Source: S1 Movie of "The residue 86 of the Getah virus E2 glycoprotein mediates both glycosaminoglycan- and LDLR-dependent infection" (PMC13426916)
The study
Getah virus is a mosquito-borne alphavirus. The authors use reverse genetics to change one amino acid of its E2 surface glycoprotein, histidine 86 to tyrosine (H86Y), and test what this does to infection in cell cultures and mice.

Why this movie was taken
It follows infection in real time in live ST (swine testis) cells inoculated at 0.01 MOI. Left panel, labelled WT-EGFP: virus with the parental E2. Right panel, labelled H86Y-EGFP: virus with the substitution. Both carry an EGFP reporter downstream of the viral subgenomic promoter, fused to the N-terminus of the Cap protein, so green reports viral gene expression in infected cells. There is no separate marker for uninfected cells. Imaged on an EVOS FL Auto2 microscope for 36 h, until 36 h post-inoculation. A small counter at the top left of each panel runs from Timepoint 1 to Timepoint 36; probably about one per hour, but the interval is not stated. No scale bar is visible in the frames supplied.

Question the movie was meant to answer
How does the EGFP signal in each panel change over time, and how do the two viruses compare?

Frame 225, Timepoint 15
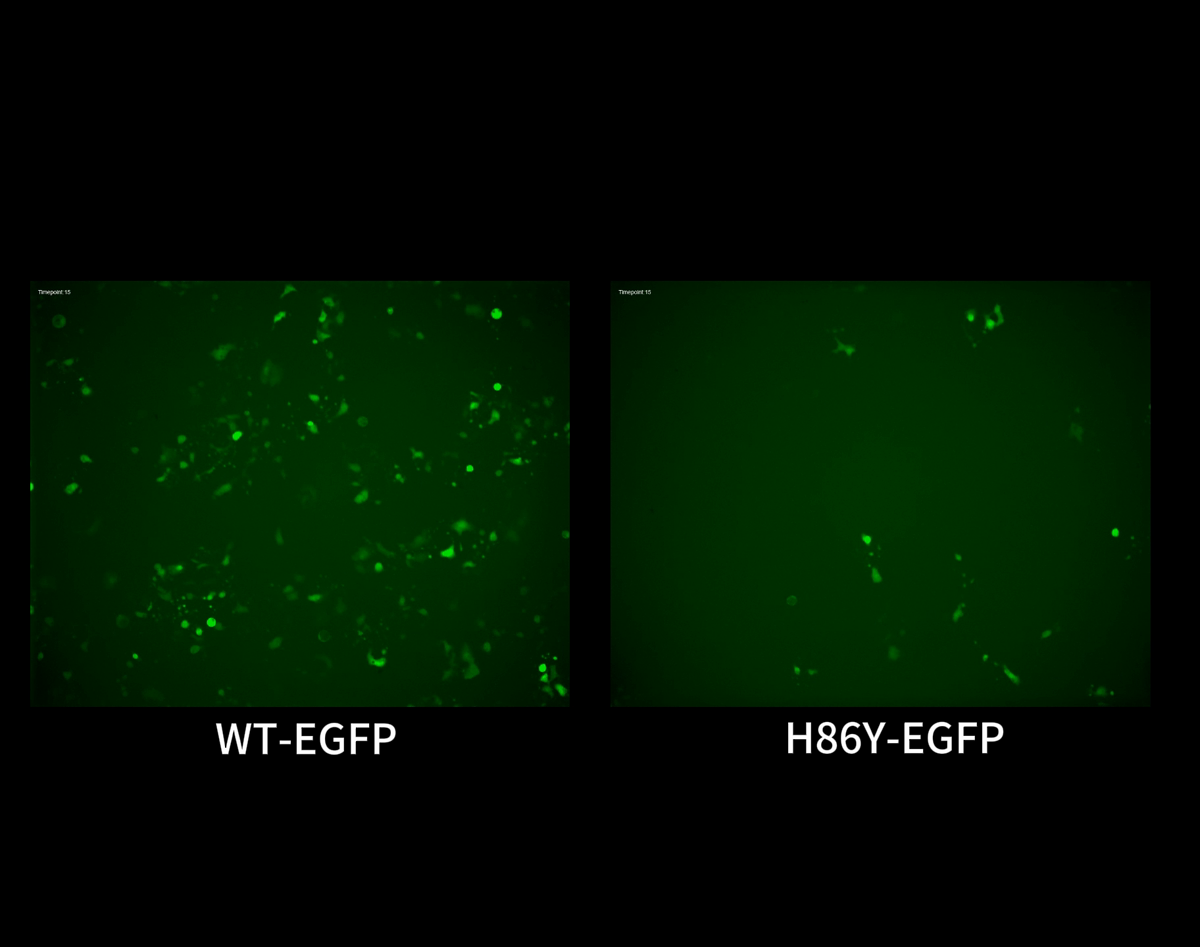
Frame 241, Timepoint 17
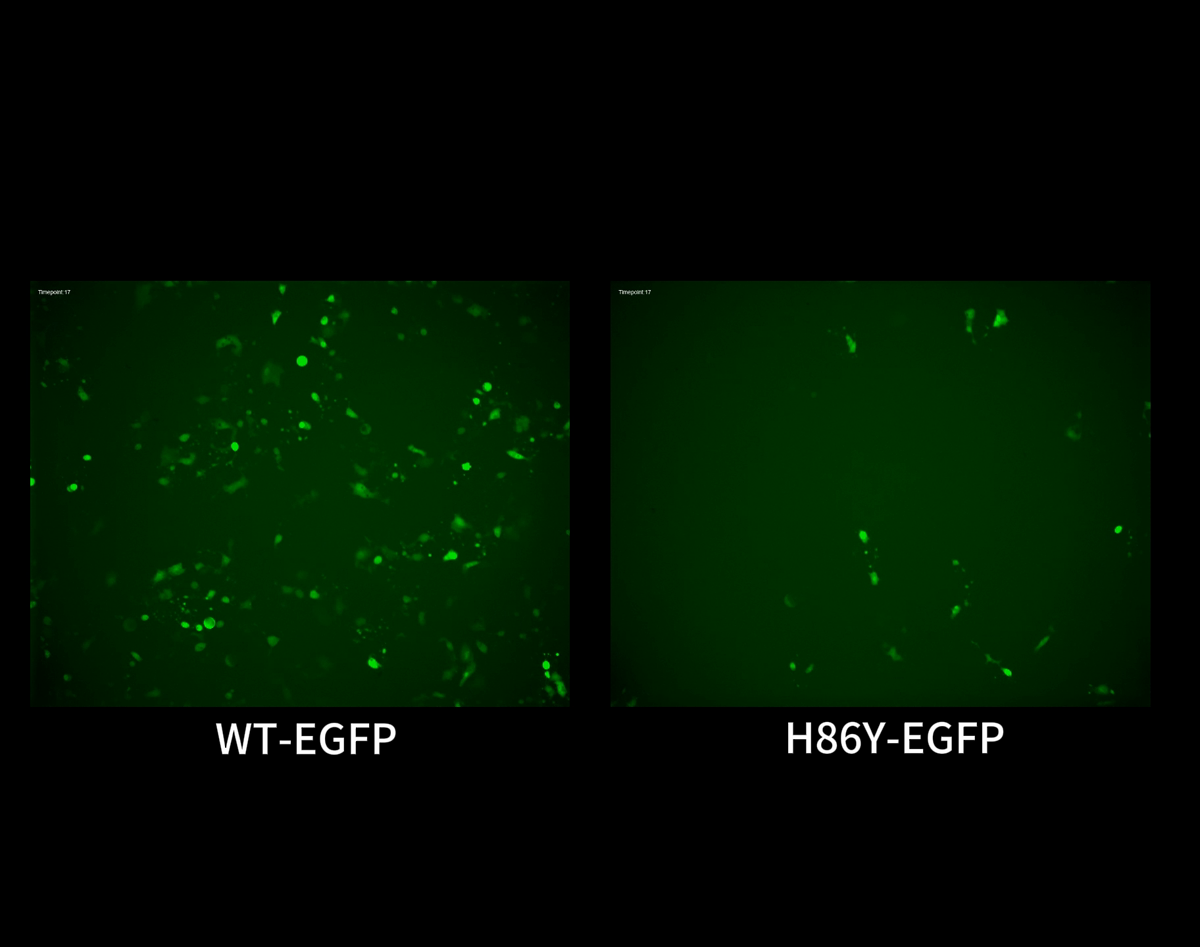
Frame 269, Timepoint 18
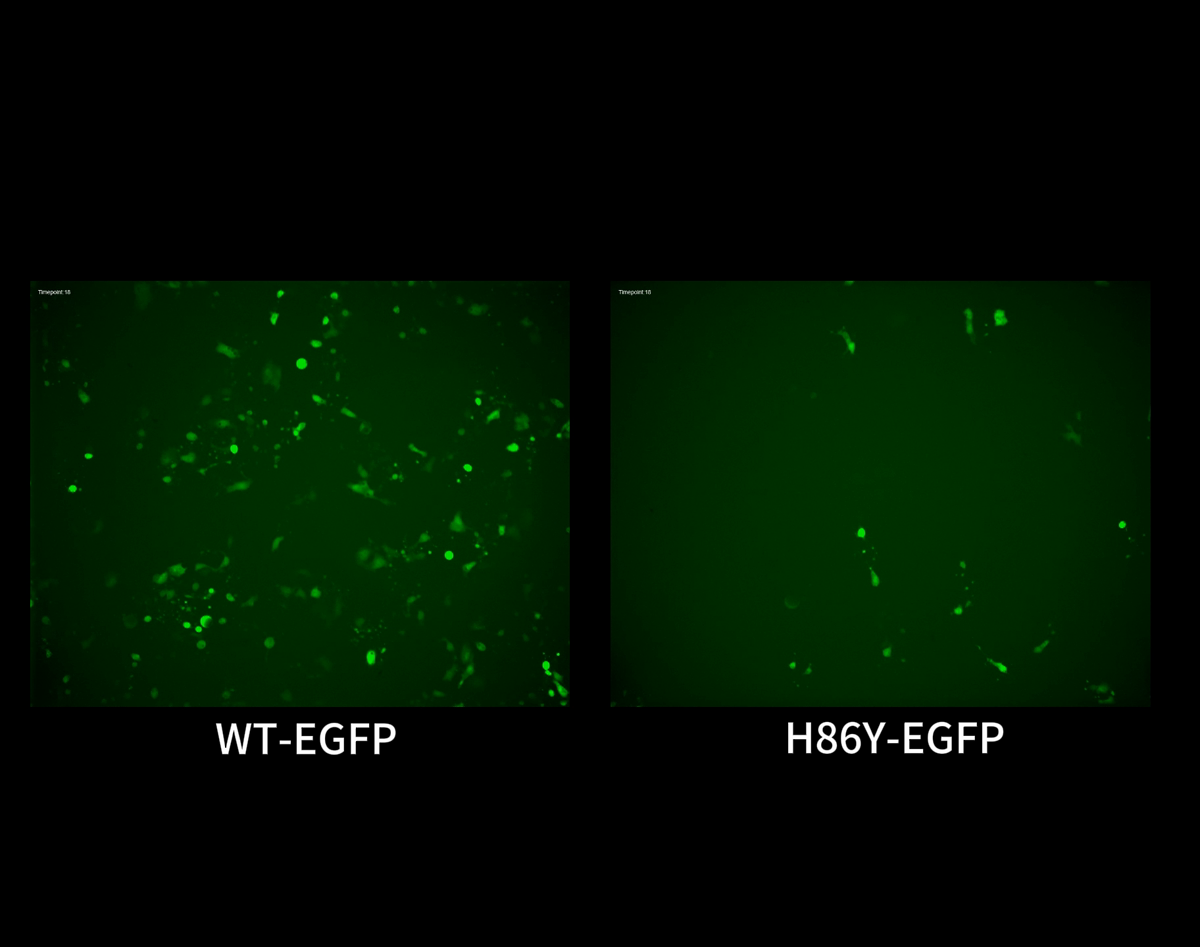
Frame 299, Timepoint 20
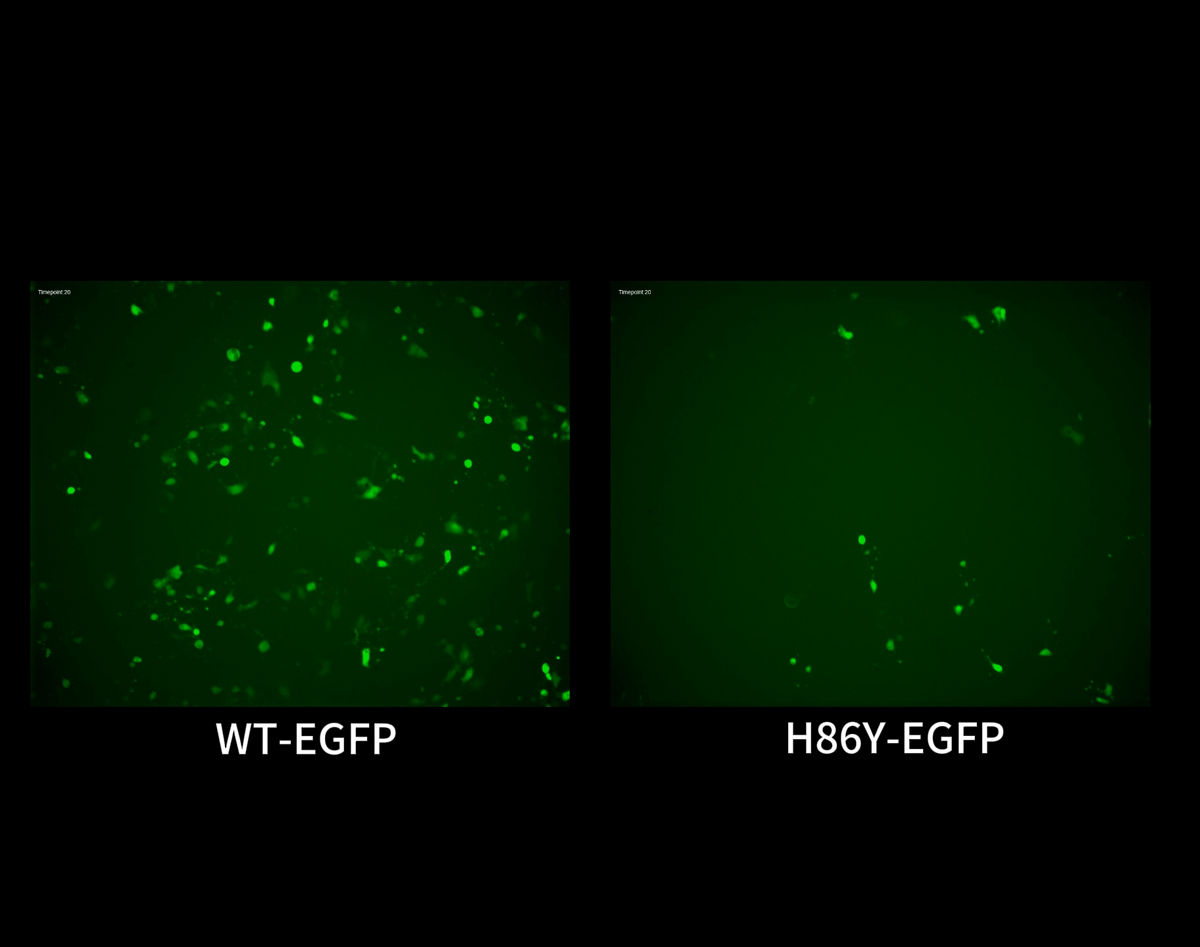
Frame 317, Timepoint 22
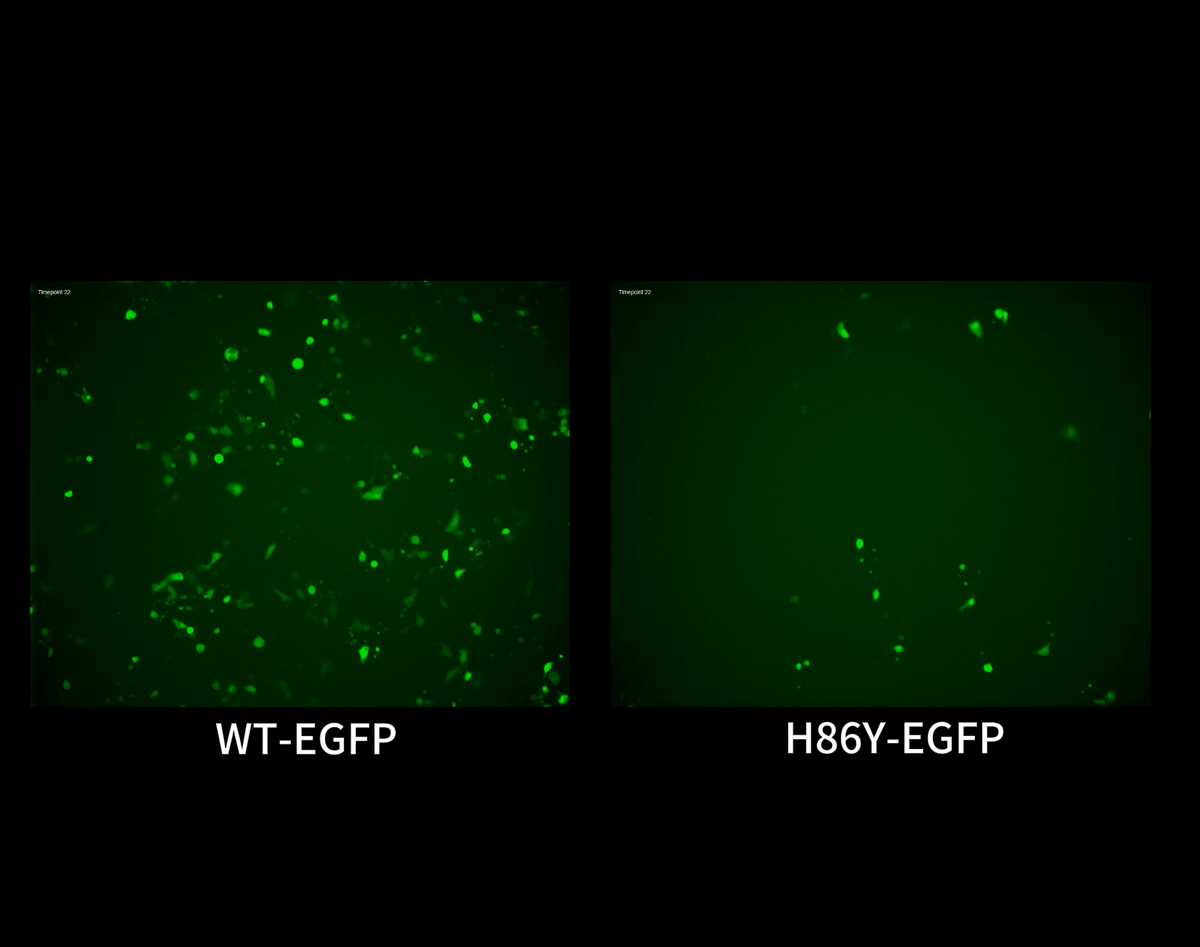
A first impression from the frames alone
WT recruitment stops around Timepoints 14 to 16 with most of the field still dark. Seen: WT positive bodies stop rising clearly near 170 to 190 while signal covers under a tenth of the field, yet total signal doubles to about Timepoint 28, so infected cells remain productive. Established knowledge: alphaviruses usually run through a susceptible layer in a few cycles. Inference: something limits new visible infection. Candidates are an antiviral state around foci, a minority of permissive cells, poor release by the Cap-fused reporter virus, spread by virus that has lost EGFP, or a layer with gaps. A Cap fusion that impairs assembly would make this largely a single-cycle assay and would also explain the constant ratio between the viruses.

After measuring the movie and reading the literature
Visible infection stalls while most cells stay dark
In one filmed field of pig cells given a glowing Getah virus, newly glowing bodies become about seven times rarer after the middle of the movie, while the cells already glowing brighten and round up and most of the field stays dark; why is not tested.

What limits new infection here cannot be tested with this movie: there is no marker for dark cells, no interferon block, no reporter titre in these cells and no second field. What can be measured is the slowing itself, and it is there.

In the one parental-virus field, 259 of 333 first-time green bodies appear by Timepoint 15, 34 in Timepoints 16 to 21, 18 in 22 to 30 and 22 in 31 to 36. Corrected for never-lit area, the rate falls from about 25 to under 4 per timepoint, at every size cut-off tried. Standing bodies of cell size hold at 109 to 129 from Timepoint 13 to 36, and signal covers under a tenth of the field. Total signal meanwhile rises 1.5 to 1.8 times to Timepoint 28, less than the claimed doubling, as cells brighten and round up. Recruitment slows; it does not stop. My earlier reading that it picks up again at the end does not survive: p is 0.03 for small bodies, 0.09 and 1.0 for larger ones.

The mutant field slows in the same windows, 36 of 50 bodies by Timepoint 15, with about 90% never lit. That argues against using up a permissive minority, or a response that grows with foci, but it is one small sample.

Mutant body positions in Figure 2E at 12, 24 and 36 h fit Timepoints 7 to 8, 19 to 20 and 32 best, so the slowing probably starts near 18 to 20 h.

The dark area is unlikely to be only bare plastic: flow on a separate culture leaves about 73% negative at 24 h. A capsid fusion that abolishes assembly does not fit reporter growth to about 10^6.6 to 10^6.8 in Vero and BHK-21. Type I and III interferon are weak candidates, since pre-treatment of these cells hardly affected another strain. EGFP loss, slow reporter spread and imaging stress stay open.

My preferred account, somewhat under even odds, is an early cohort with staggered reporter onset and slow secondary spread. Two results count against it: 27% positive at nominal multiplicity 0.01, and untagged titres in these cells still rising tenfold between 24 and 36 h.

The paper plots near-flat totals from 24 to 36 h without discussing a stall in the passages I read. The nearest opened paper shows restricted spread of La Crosse virus in keratinocytes. What is left as new is a small case of a known kind.

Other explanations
(a) Type I/III interferon state. FOR: interferon genes and ISGs are induced in GETV-infected ST cells. AGAINST: pre-treating ST cells with 1,000 IU/mL IFN-alpha, omega or lambda3 did not significantly affect GETV (other strain, MOI 0.1); H86Y slows with far fewer foci. About 0.12.
(b) A permissive minority used up. FOR: about 73% GFP-negative at 24 hpi by flow. AGAINST: H86Y slows with far fewer used; one small field. About 0.1.
(c) Cap fusion makes a single-cycle virus. AGAINST: WT-EGFP grows from about 3.3 to 6.6 log TCID50/mL in Vero and 3.4 to 6.8 in BHK-21. Open: reporter growth in ST cells was not shown, so slow spread there is part of the preferred account. As stated about 0.05.
(d) EGFP-loss virus spreading unseen. FOR: alphavirus reporters can be excised (abstract only). AGAINST: usually takes passages; another GETV-EGFP kept expression over ten passages (different insertion site). About 0.08.
(e) Gaps in the layer. AGAINST as the whole answer: flow on a separate culture shows about 73% GFP-negative events. Gaps in this field cannot be excluded. About 0.07.
(f) Imaging stress or an unrepresentative field. FOR: late WT:H86Y signal ratio is about 5.4-5.8 here versus 1.9 in positive cells by flow, though these are different quantities. No unimaged field to compare. About 0.13.

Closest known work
Nearest: PMC7150866 (opened, passages): La Crosse virus in HaCaT cells; low-MOI infection gives little rise in positive cells. Same: restricted multi-cycle spread in a layer that can be infected. Differs: bunyavirus, human cells, interferon shown to be the cause. Left as new: only that a GETV reporter shows a similar slowing in ST cells, with timing, in one field per virus.
PMC10580916 (opened, passages): measles-mCherry centres in airway epithelium plateau at 3-5 days, independent of interferon. Differs: virus, tissue, days, little cell death.
PMC10337660 (opened, passages): GETV in ST cells; IFN-I/III pre-treatment ineffective, IFN-gamma effective. Differs: strain, no live imaging.
PMC11992769 (opened, passages): GETV with EGFP after E1, expression kept over passages. Differs: insertion site, no time-lapse.
PMC7354468 (not opened, abstract): loss of GFP from an alphavirus reporter.

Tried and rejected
Repeated or spliced frames: only the regular 15-frame hold. Saturation and drift: not the cause. Threshold choice: plateau at three thresholds and with spot detection. Crowding hiding births: free-area correction leaves the fall at three size cut-offs. Turnover: spot-based births and losses continue late, but include motion and fragments; the stricter body test gives few. Late restart: not robust to size cut-off, so dropped as a claim. Timepoint equal to hpi: poorer fit to Fig 2E than a shift of about 4 h. A bright disc present only around TP28-31 looks like a floating cell or debris.

